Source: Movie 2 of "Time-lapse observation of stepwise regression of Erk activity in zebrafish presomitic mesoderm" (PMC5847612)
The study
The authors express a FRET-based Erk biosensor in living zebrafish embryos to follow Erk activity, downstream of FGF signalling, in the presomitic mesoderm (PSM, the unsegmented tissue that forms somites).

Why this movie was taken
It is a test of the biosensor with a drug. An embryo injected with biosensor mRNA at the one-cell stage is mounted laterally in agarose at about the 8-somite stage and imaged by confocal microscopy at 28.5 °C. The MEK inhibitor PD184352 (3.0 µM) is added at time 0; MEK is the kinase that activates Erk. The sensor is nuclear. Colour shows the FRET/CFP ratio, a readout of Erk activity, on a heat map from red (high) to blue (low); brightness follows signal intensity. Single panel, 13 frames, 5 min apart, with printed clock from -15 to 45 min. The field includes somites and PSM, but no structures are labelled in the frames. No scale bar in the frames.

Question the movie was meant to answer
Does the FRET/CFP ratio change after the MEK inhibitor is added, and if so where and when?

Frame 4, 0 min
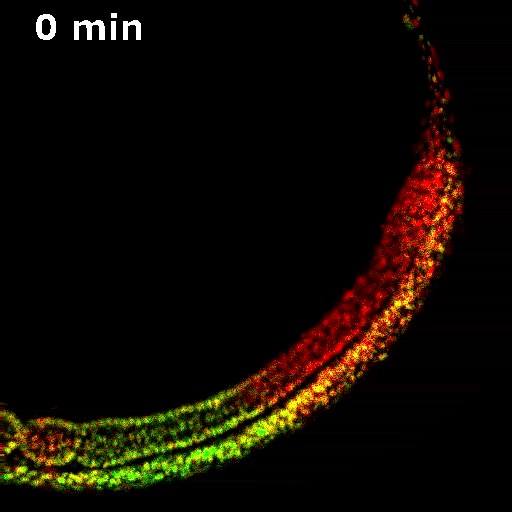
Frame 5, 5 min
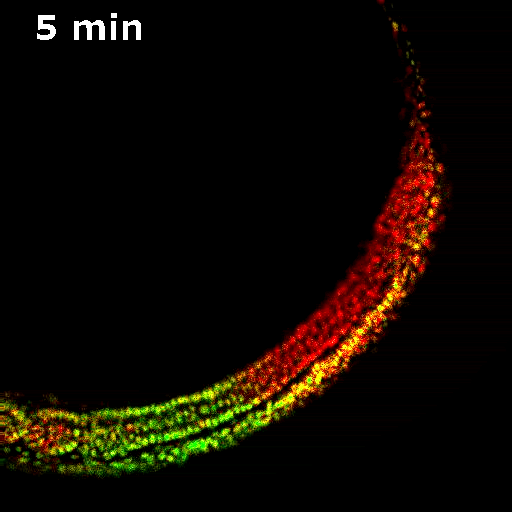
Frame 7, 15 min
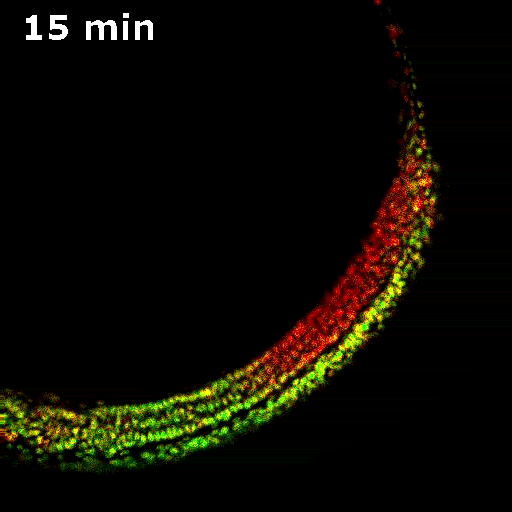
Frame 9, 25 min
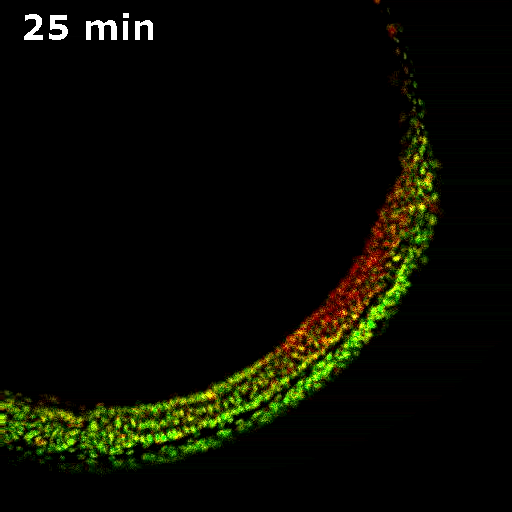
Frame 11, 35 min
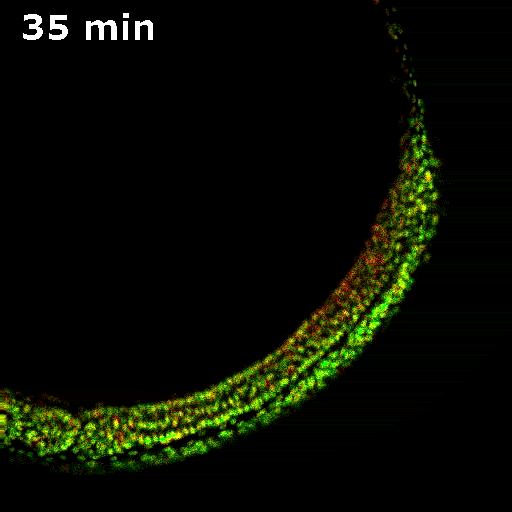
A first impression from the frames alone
The drug clears the PSM from both ends, so the last Erk-active zone lies in the mid-posterior PSM and not at the tailbud tip. Seen: before the drug the whole posterior PSM reads near the top of the scale. After the MEK inhibitor, the anterior margin drops first (10 to 15 min). The tailbud end and dorsal tailbud then become mixed by 20 to 25 min, while a segment of PSM ahead of them still reads high until about 30 min. Known: FGF is made in the tailbud, so a simple source gradient predicts the highest Erk activity, and the last to clear, nearest the tailbud. Inference: if cells lose phosphorylated sensor at similar rates, the time at which each drops off the top of the scale ranks its hidden starting activity. The true peak would then lie ahead of the tailbud tip. Alternatively the thin tailbud receives drug sooner, or progenitors have faster phosphatases or Erk feedback. Scale saturation prevents a choice.

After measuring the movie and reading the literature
Erk signal peaks ahead of the tailbud tip
In two zebrafish embryos given drugs that block Erk signalling, the Erk sensor signal in the unsegmented mesoderm faded from both ends towards the middle, probably because it was already highest in the middle, a profile the source paper plots for an untreated embryo but does not discuss.

What could not be tested comes first: there are no unclipped ratios for the drugged embryos, no embryo mounted another way, and no cell markers at the tailbud tip. So the pattern is shown and its cause is inferred.

Seen: in 2 of 2 drug-treated embryos the Erk sensor in the posterior presomitic mesoderm fades from both ends, and the middle is last. With the MEK inhibitor, half-times are about 15 min near the tip, 30 min in the middle and 18 min near the anterior border; with the FGF receptor inhibitor, about 15, 22-23 and 15 min. The ends go together, so the claim that the anterior margin goes first is wrong. The order holds across brightness bands. The sample shifts when the MEK inhibitor is added, but the pattern develops afterwards.

The middle is also highest before or without drug in 3 of the 4 other movies opened. Untreated Movie 3 and clock-deficient Movie 5 are near the top in the middle and pale at the tip; Movie 1 starts at 0.66 near the tip against 0.91 in the middle. Not all the evidence agrees. Movie 5 flattens with time. Movie 7 shows a weak posterior drop at first and then none, though it is clipped and cropped.

The simplest reading is that high starters leave the top of a clipped scale last. In Movie 1 starting level explains the timing without any position term. In Movie 2 it does not fully: the tip clears about 4 min sooner than the border at equal displayed level. Clipping could cause that, and so could faster drug entry. Below the ceiling the fall takes similar time everywhere. A lower ratio at the tip may also come from mixed tissues where the embryo is thin and curved, so it is not shown that progenitor cells have less active Erk.

The source paper's drug figure plots two circles and its text reports only a gradual decrease. Yet Supplementary Fig. S1a plots a profile that peaks inside the posterior PSM and falls to about half at the posterior end, and Fig. 2b pales at its far end. The authors analyse only the anterior slope. The claim about peak position is thus already plotted, in one embryo, without comment. What remains is the clearance order in two embryos, largely a consequence of that profile. Nearest other work, a transgenic version of the sensor, compares before and after in one tail bud region. I score this low.

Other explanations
(1) Faster drug entry at the thin tip: about 15% as main cause, about 35% as a contributor. For: the Movie 2 position term, the 4 min faster tip at equal baseline, yolk side last. Against: low tip without drug in Movies 3 and 5; the anterior margin, not thin, clears as early. Decisive test (remounting) not available. (2) Faster phosphatase or feedback at the tip: about 5%. Against: no trend in fall duration, but 5-min sampling and one embryo per drug cannot exclude it. (3) Tissue mixing or optical section at the tip: about 40% as a contributor to the low tip reading. For: the band thins from about 60 to 40 px. Not testable without cell markers; would also shape S1a. (4) Focus or brightness artefact: under 10%. Against: same order in all brightness bands; Movie 1 shows it with a frame 4-5 correlation of 0.92.

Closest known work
Nearest is the source PMC5847612 (opened): same movies; plots an interior peak (S1a, 2b) without comment. Left as unremarked: the two-ended clearance order in 2 embryos. PMC6337290 (opened by passages): same group, transgenic sensor; PD184352 and SU5402 lower one tail bud region to basal levels, before/after, no order along the PSM in the passages read. PMC10102234 (opened by passages): 10 uM PD184352 for 15 min abolishes detectable phospho-Erk throughout the PSM in 8-somite embryos; higher dose and fixed tissue, so the sensor's slower fade may partly be drug or sensor kinetics. PMC6063364 (opened by passages): ppERK profiles at 14-26 somites, tail bud excluded when scaling; no posterior dip stated in the passages read. PMC13268175 (opened by passages): Fgf specifies posterior progenitors; no Erk profile found there. Akiyama 2014 was not opened.

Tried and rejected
Per-frame circle fit drifted with the focus jump; a fixed arc was used. Dim-pixel bias rejected by brightness bands. Log-linear rates were scattered and mostly undefined in Movie 1, so threshold durations were used. 'Anterior margin first' rejected. Movie 7 was measured late in both colour panels: weak early posterior drop only, then clipped and cropped. Drug entry is rejected as sufficient, not as a contributor. Literature searches gave no direct report of a tailbud dip, weak evidence since they match titles and abstracts.

